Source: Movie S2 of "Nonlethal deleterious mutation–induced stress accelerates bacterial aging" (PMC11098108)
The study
The authors compare wild-type Escherichia coli K-12 BW25113 with single-gene deletion mutants, especially one lacking the ATP synthase alpha-subunit (ΔatpA), in rich, moderate and poor media. Single cells are followed in a "mother machine", a device that traps cells in narrow channels about 1 µm wide while fresh medium flows through.

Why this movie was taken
It is one example from the long-term single-cell recordings, used to help interpret the fluorescence signals in trapped cells. The labels in the frame read: DIC (grey), PRJ2001-GFP-Fis (green; plasmid-borne GFP fused to the DNA-binding protein Fis, labels the chromosome) and pZA-3R-mcherry (red; plasmid-borne constitutive mCherry). Media contained antibiotics (kanamycin, chloramphenicol or both, depending on strain) and IPTG to induce GFP-Fis; about 30 °C. One vertical channel is shown in overlay; black areas are empty. The printed clock (hr:min) runs from 00:00 to 56:35; images in the study were taken every 3 to 10 min. Strain and medium of this example are not stated; no scale bar is visible.

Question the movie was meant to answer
How do the growth, division, shape and green and red signals of a trapped cell change over the recording?

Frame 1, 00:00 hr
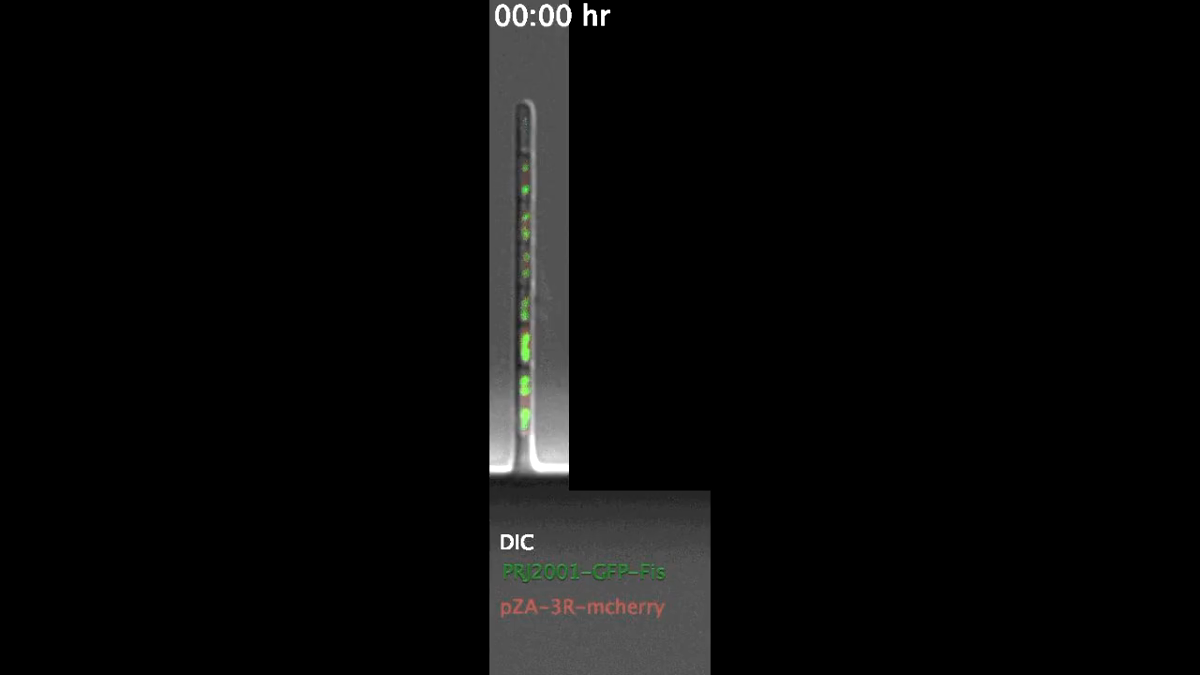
A single file of E. coli occupies a dead-end channel, fed by nutrients, IPTG and antibiotic diffusing in from the flowing medium at the open mouth. In a working mother machine, the cell at the closed end keeps its old pole through successive divisions, while growth pushes its descendants toward the mouth, where they are washed away. The recording can therefore follow one ageing cell for more than two days, testing how long it keeps growing, dividing and making protein.

GFP-Fis binds DNA and so outlines the nucleoids. mCherry, made constitutively, fills the cytoplasm and shows faintly between and beside them. Many nucleoids lie in pairs or have two lobes, as expected of cells that have replicated and are segregating their chromosomes, so the population was probably growing when loaded. Growth itself cannot be judged from one frame.

The cells are not equal: GFP-Fis is compact and dim toward the closed end, but bright and broad in the cells near the mouth. Uneven plasmid copy number or expression, or different access to inducer and nutrients, could explain this. The innermost stretch shows almost no label, and whether it holds a non-expressing cell, a dead one or only medium is unclear.

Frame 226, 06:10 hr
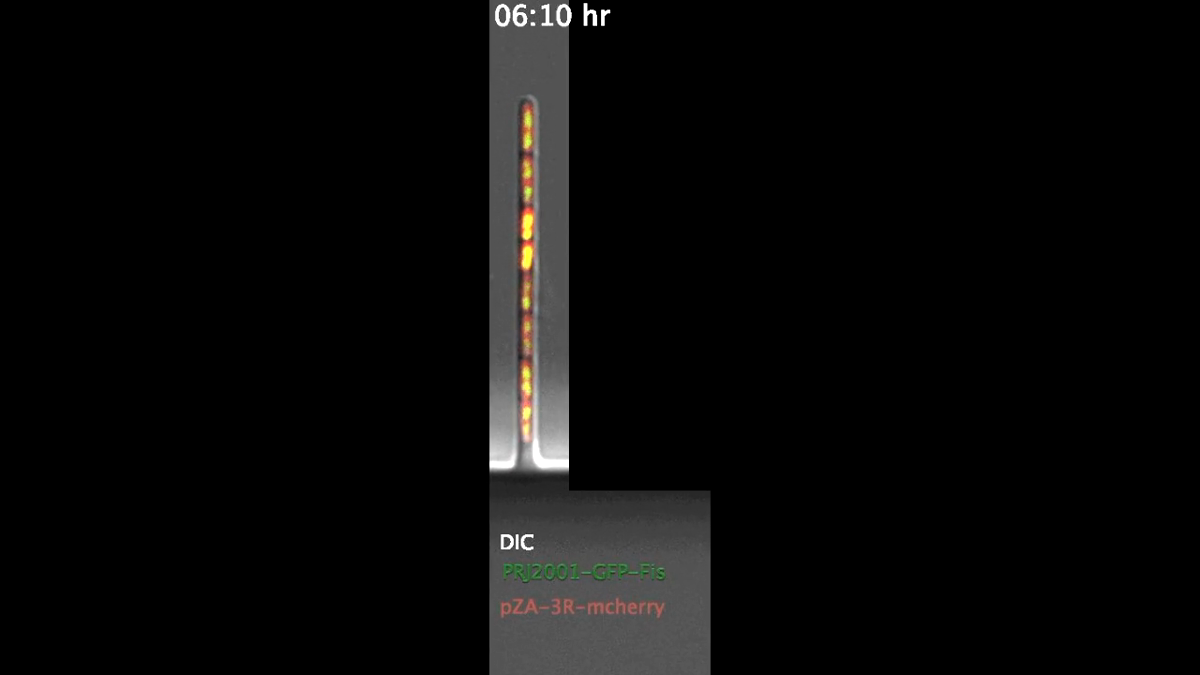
The cells adapt to the channel and raise their protein content: mCherry, barely visible at loading, now fills most cells and overlaps GFP-Fis on the nucleoids. The rise comes mainly between about 3 and 5 h, first in the inner half and later near the mouth. It probably reflects expression outpacing dilution by growth until a new balance is reached. In the first hour nucleoid-shaped GFP-Fis vanishes and returns within 5 to 10 min several times, so that early dip is defocus.

Brightness is not a fixed property of position, because it travels with lineages. Strong expressers near the mouth at 3 h are washed out by 03:40. A second group appears in the inner half from about 03:20 and is pushed outward. The bright pair now in mid-channel descends from one strongly expressing cell, second from the closed end at 05:00, which has divided by 05:45. Growth, division and washout therefore reshuffle the pattern. Both reporters often rise in the same cells, pointing to shared expression capacity or slower dilution rather than one plasmid's copy number.

The innermost stretch now holds a cell with paired nucleoids and mCherry, and weak label is visible there within the first hour, so the blank region was probably a weakly expressing living cell. Cells remain short rods, so division keeps pace with growth.

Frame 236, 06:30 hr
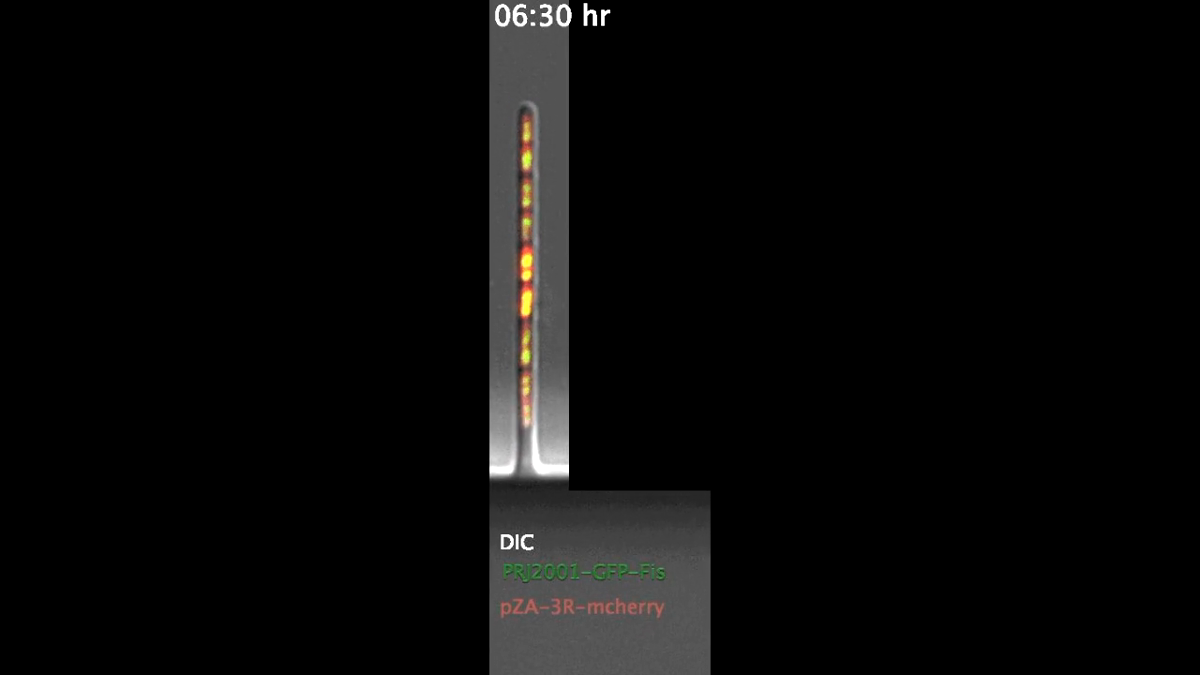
The file grows and expels its outermost members, now followed cell by cell. By 06:20 the two cells nearest the mouth, partly separated sister-like units with paired nucleoids, are gone, probably pulled out by flow along the main channel. The remaining cells then advance into the vacated space, so loss at the mouth opens room and growth behind refills it.

Elongation is spread along the file. The two innermost cells together lengthen by roughly a quarter in 20 min, implying a doubling time near one hour if sustained. In the innermost cell the paired nucleoids move apart, consistent with segregation as the cell elongates, but no new division is clearly completed here.

The strongly expressing pair stays bright while being pushed toward the mouth, and its neighbours stay dimmer. High expression therefore travels with the cells, which favours inherited protein or plasmid content over local inducer or nutrient supply, and supports the earlier view that growth reshuffles brightness.

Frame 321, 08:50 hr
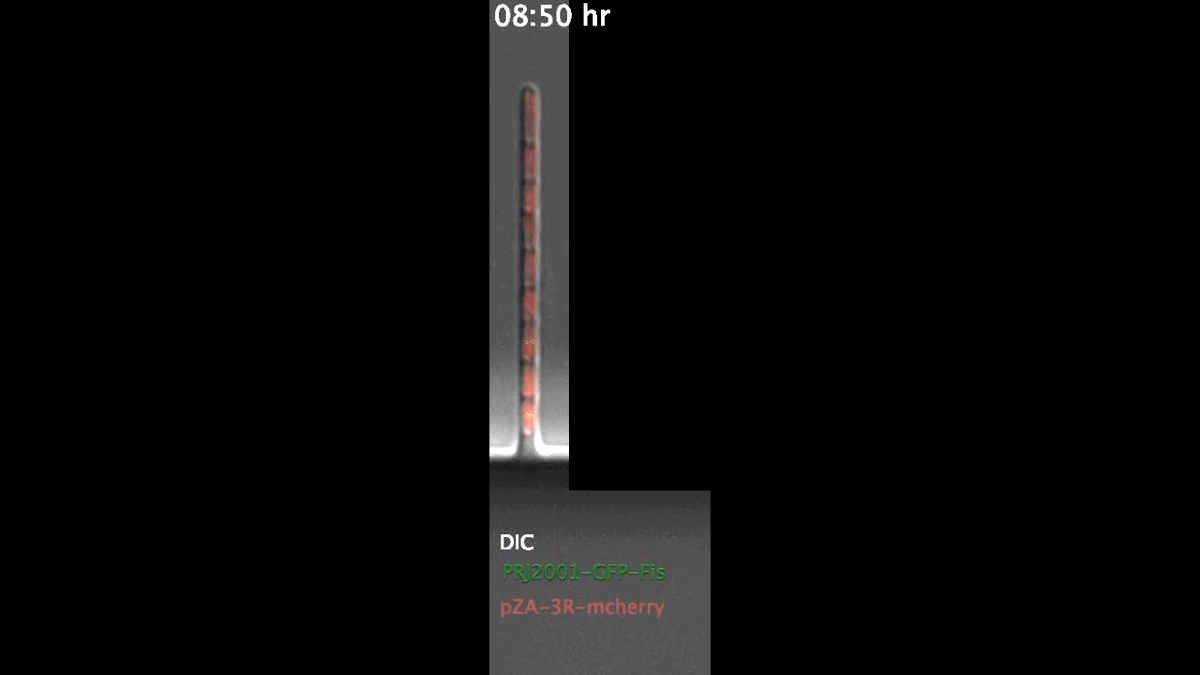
The file keeps growing steadily. The strongly expressing pair moves from mid-channel to the mouth; the last of it is there at 07:45 and gone at 07:50. Up to 07:45, the cells behind it slightly more than double their combined length in 75 min, a doubling time near 70 min. Nucleoids multiply along the file while cells stay short, so segregation and division apparently keep pace.

Inherited content explains the pair's brightness as it travels, but not what follows: between 07:45 and 07:50 the remaining cells, descended from dimmer ones, brighten together in both reporters and then stay bright. New protein cannot accumulate in every cell that fast, so focus or exposure made most of this step.

At 08:50 nucleoid-shaped GFP-Fis has virtually vanished from every cell and mCherry is weak and diffuse, although both were strong 5 min earlier. Dilution over 5 min would remove only about 5% of a stable protein, and Fis leaving DNA would leave diffuse GFP. The cells remain in file with mCherry inside, arguing against mass lysis. Defocus or a missed GFP exposure is most likely; recovery of sharp nucleoids would support this.

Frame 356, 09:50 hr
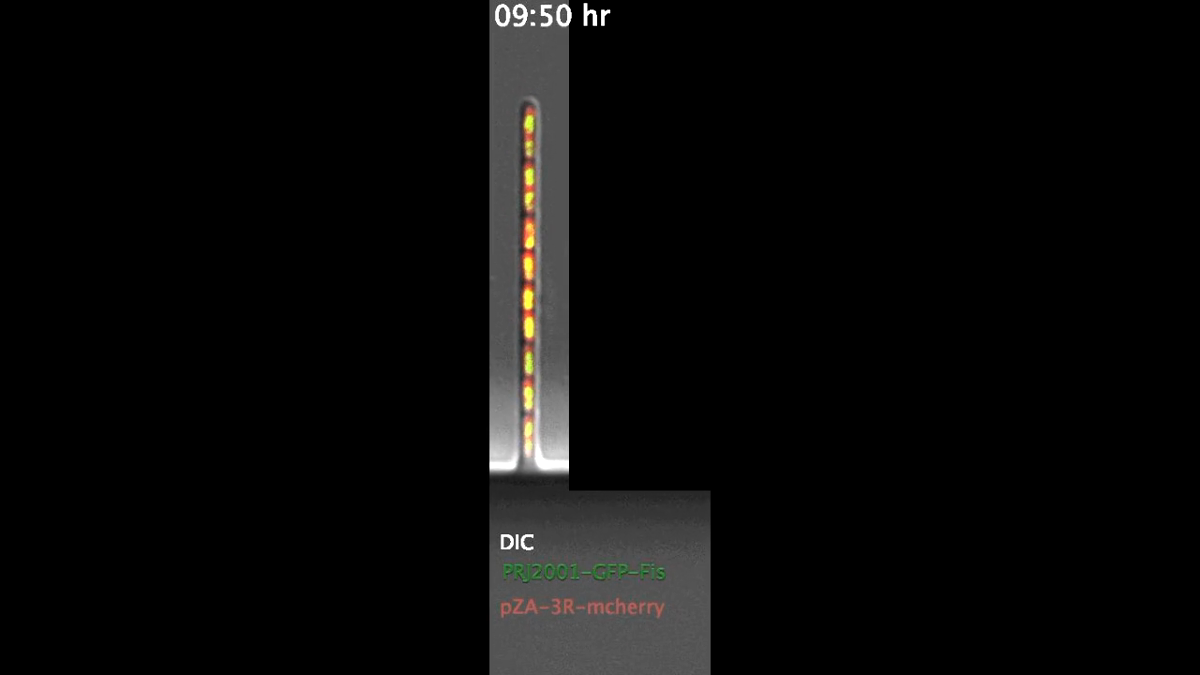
The cells continue to grow, segregate chromosomes and divide. The file behind the mouth lengthens about 1.7-fold in 45 min, a doubling time near one hour. The innermost cell at 09:05 elongates, and by about 09:25 a gap begins to split it into two apparent daughters, clearly separated by 09:50, each with two nucleoid lobes, so segregation is advanced before the daughters separate. The daughter at the closed end would keep the old pole. Near the mouth, units are lost by 09:10, 09:20, 09:30 and 09:45, so washout removes one roughly every 10 to 15 min and growth behind refills the channel each time.

Sharp nucleoids return by 09:00, so the GFP-Fis loss at 08:50 was not loss of chromosomes or of Fis binding. At 09:30 mCherry nearly disappears and returns by the next image, too fast for dilution and resynthesis of a stable protein. Both losses are acquisition faults. Differences between cells in one frame are more trustworthy: a bright group behind the two new cells stays bright while being pushed outward, supporting inherited content.

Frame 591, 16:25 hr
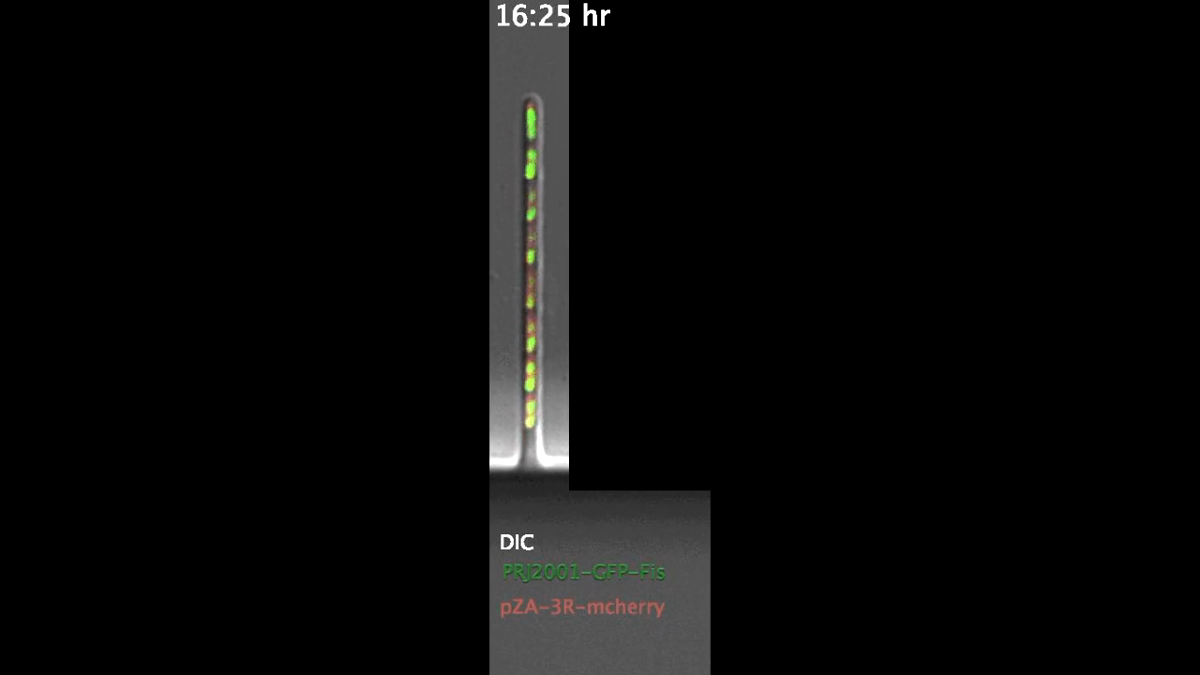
The file keeps turning over, but its two reporters become uncoupled. The strongly expressing group reaches the mouth by 10:50 and is gone by 12:00, so growth is still clearing the channel then. After about 13:05 mCherry fades, first toward the closed end and later in cells nearer the mouth, until at 16:25 it is weak nearly everywhere while GFP-Fis stays bright. This lasts hours and has a spatial order, unlike the earlier brief dropouts, so mCherry synthesis has probably fallen behind dilution, perhaps with fewer plasmid copies. The earlier idea of a shared expression capacity cannot explain this phase.

DNA organisation becomes less uniform. GFP-Fis forms one long, bright body in the innermost cell, whereas several mid-channel cells pair a compact bright patch with a much fainter one. Unequal GFP-Fis binding, aggregation or local defocus could explain this. Cell lengths change little, so filamentation is not evident; these widely spaced times cannot show whether growth has slowed.

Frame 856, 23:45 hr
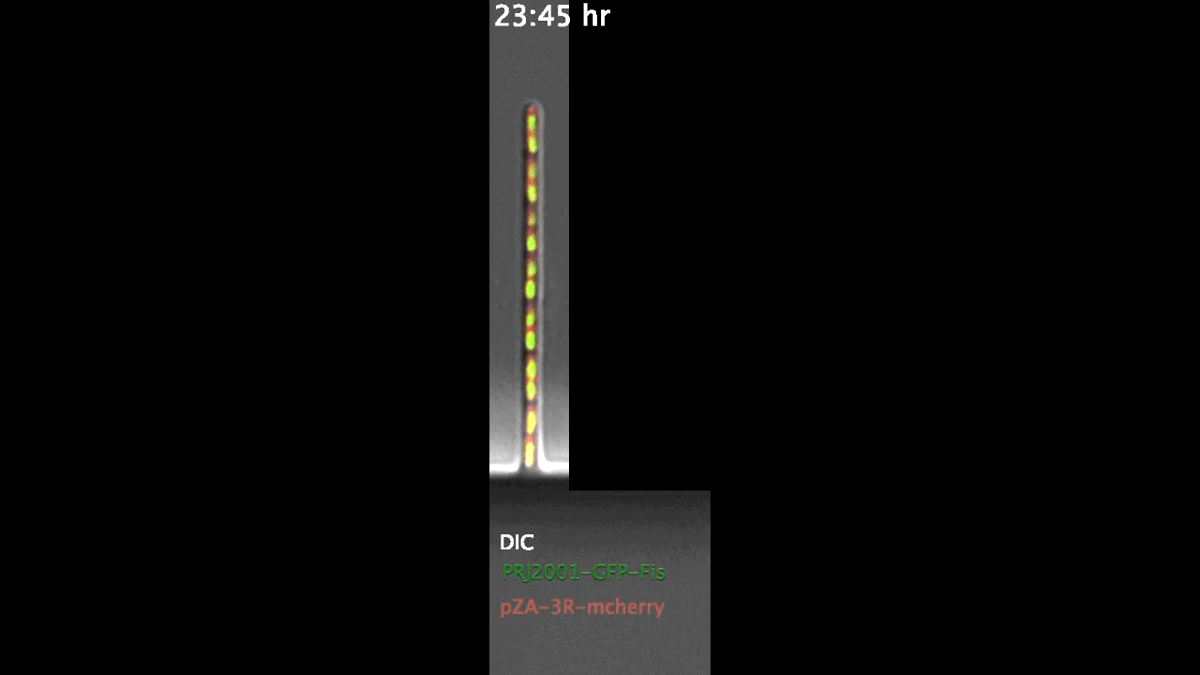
The cells recover strong mCherry without losing GFP-Fis, so the fade seen at 16:25 was not permanent and probably not loss of the mCherry plasmid. mCherry stays low on average until about 22 h, but not uniformly: a lineage with bright GFP-Fis and somewhat higher mCherry starts at the closed end near 17:00, fills the outer half by 18:50 and is washed out by about 20:15. A second, weaker such band passes the mouth between about 21 and 22 h. Between 22:30 and 23:45 mCherry then rises gradually in cells all along the file. The seeming swings near the mouth are therefore inherited states carried outward by growth, and the slow recovery, several images long, supports a real change in mCherry synthesis and in copy number or expression.

Nearly every cell carries two separated nucleoids, including the innermost, whose single long GFP-Fis body has given way to a compact pair, consistent with continued segregation. In many cells the mouth-facing nucleoid is brighter, as at 22:30. Old and new poles alternate along such a file, so this shared direction does not fit pole age; cells tilted relative to the focal plane are a possible cause.

The file's outer end moves back and forth as units are shed and replaced, with a doubling time of roughly 65 to 75 min. Cells remain short rods.

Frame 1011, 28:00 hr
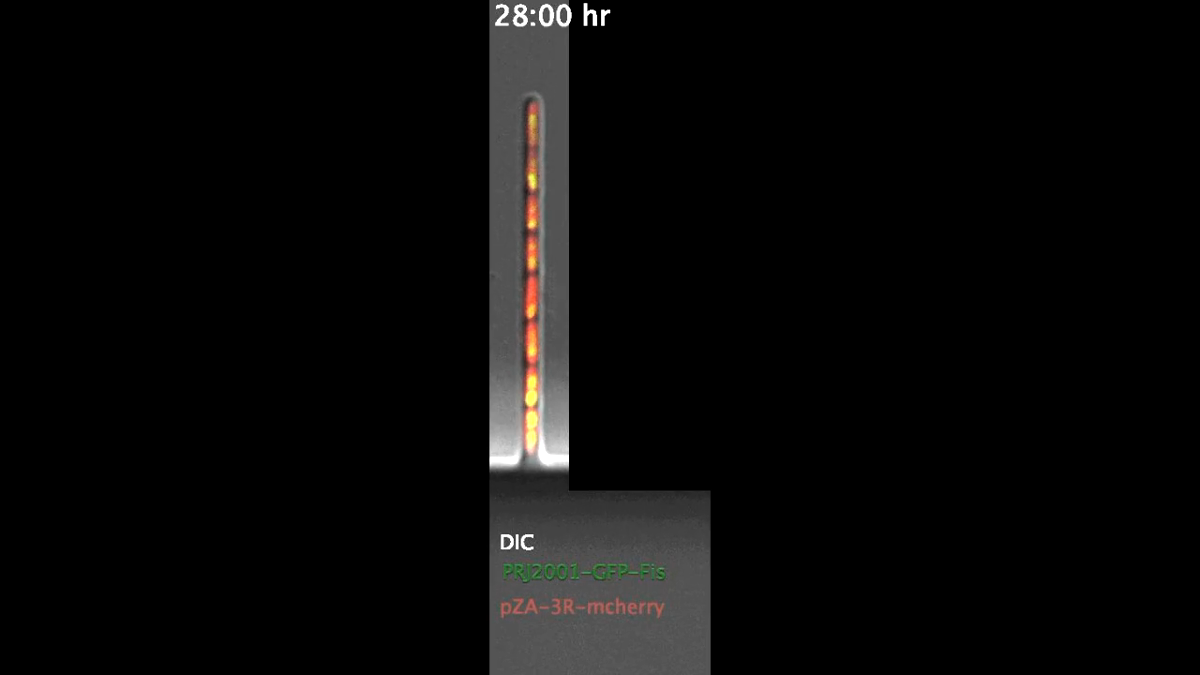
The cells keep growing and shedding descendants, without clear filamentation or arrest. The outer end of the file advances to the mouth and drops back about every 20 min as units are lost, so growth and loss stay balanced; the file doubles in roughly 60 to 75 min.

mCherry keeps climbing from 24 h and stays high through 28:00. The one exception, at 27:20, is a single image: mCherry is strong 10 min before and again 5 min after, which no turnover of a stable protein could do. That dropout is an acquisition fault, but the slow rise around it is not. The high state outlasts several doublings, so synthesis must be outpacing dilution, just as it fell behind before 16:25.

GFP-Fis weakens deep in the channel from 27:40, while cells near the mouth stay bright. Inner cells were bright at 27:30, and a fall to about half in 15 min is faster than dilution, so local focus is more likely than chromosome loss. Most cells near the mouth carry paired nucleoids, consistent with continuing segregation, while many inner and mid-channel cells again have a brighter mouth-facing nucleoid.

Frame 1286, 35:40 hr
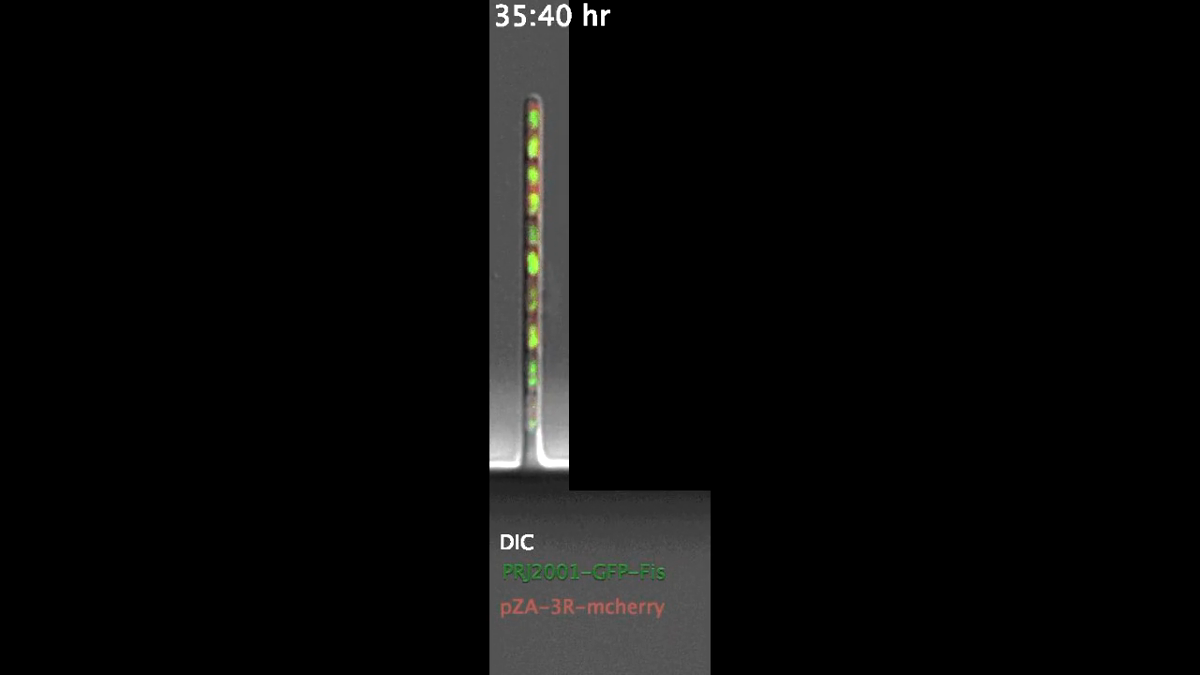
The innermost lineage now produces descendants poor in mCherry, and growth replaces the mCherry-rich file with them. mCherry falls step by step toward the closed end: by 30:40 a first boundary separates dimmer inner cells from brighter outer ones and moves outward, reaching the outer half by 31:20. A second, sharper boundary forms behind it, so at 31:55 only four inner nucleoids lie in the low zone. That boundary then moves outward steadily: eight nucleoids lie behind it at 33:05, the low stretch about doubles in 70 min, and the last strong cells leave the mouth by 33:15. The match with the file's own doubling time means the boundary marks a lineage, not a zone of the channel.

Neighbours that differ so sharply at one moment cannot be explained by exposure or focus. Reduced synthesis, perhaps from fewer plasmid copies, followed by dilution is the likely cause; in other E. coli, stochastic replication and partition make multicopy plasmid number vary widely between cells (PMC10960800). Faint mCherry in the inner cells by 35:40 argues against complete plasmid loss.

GFP-Fis still marks separated nucleoids, but unevenly, and is faintest near the mouth. Cells stay short.

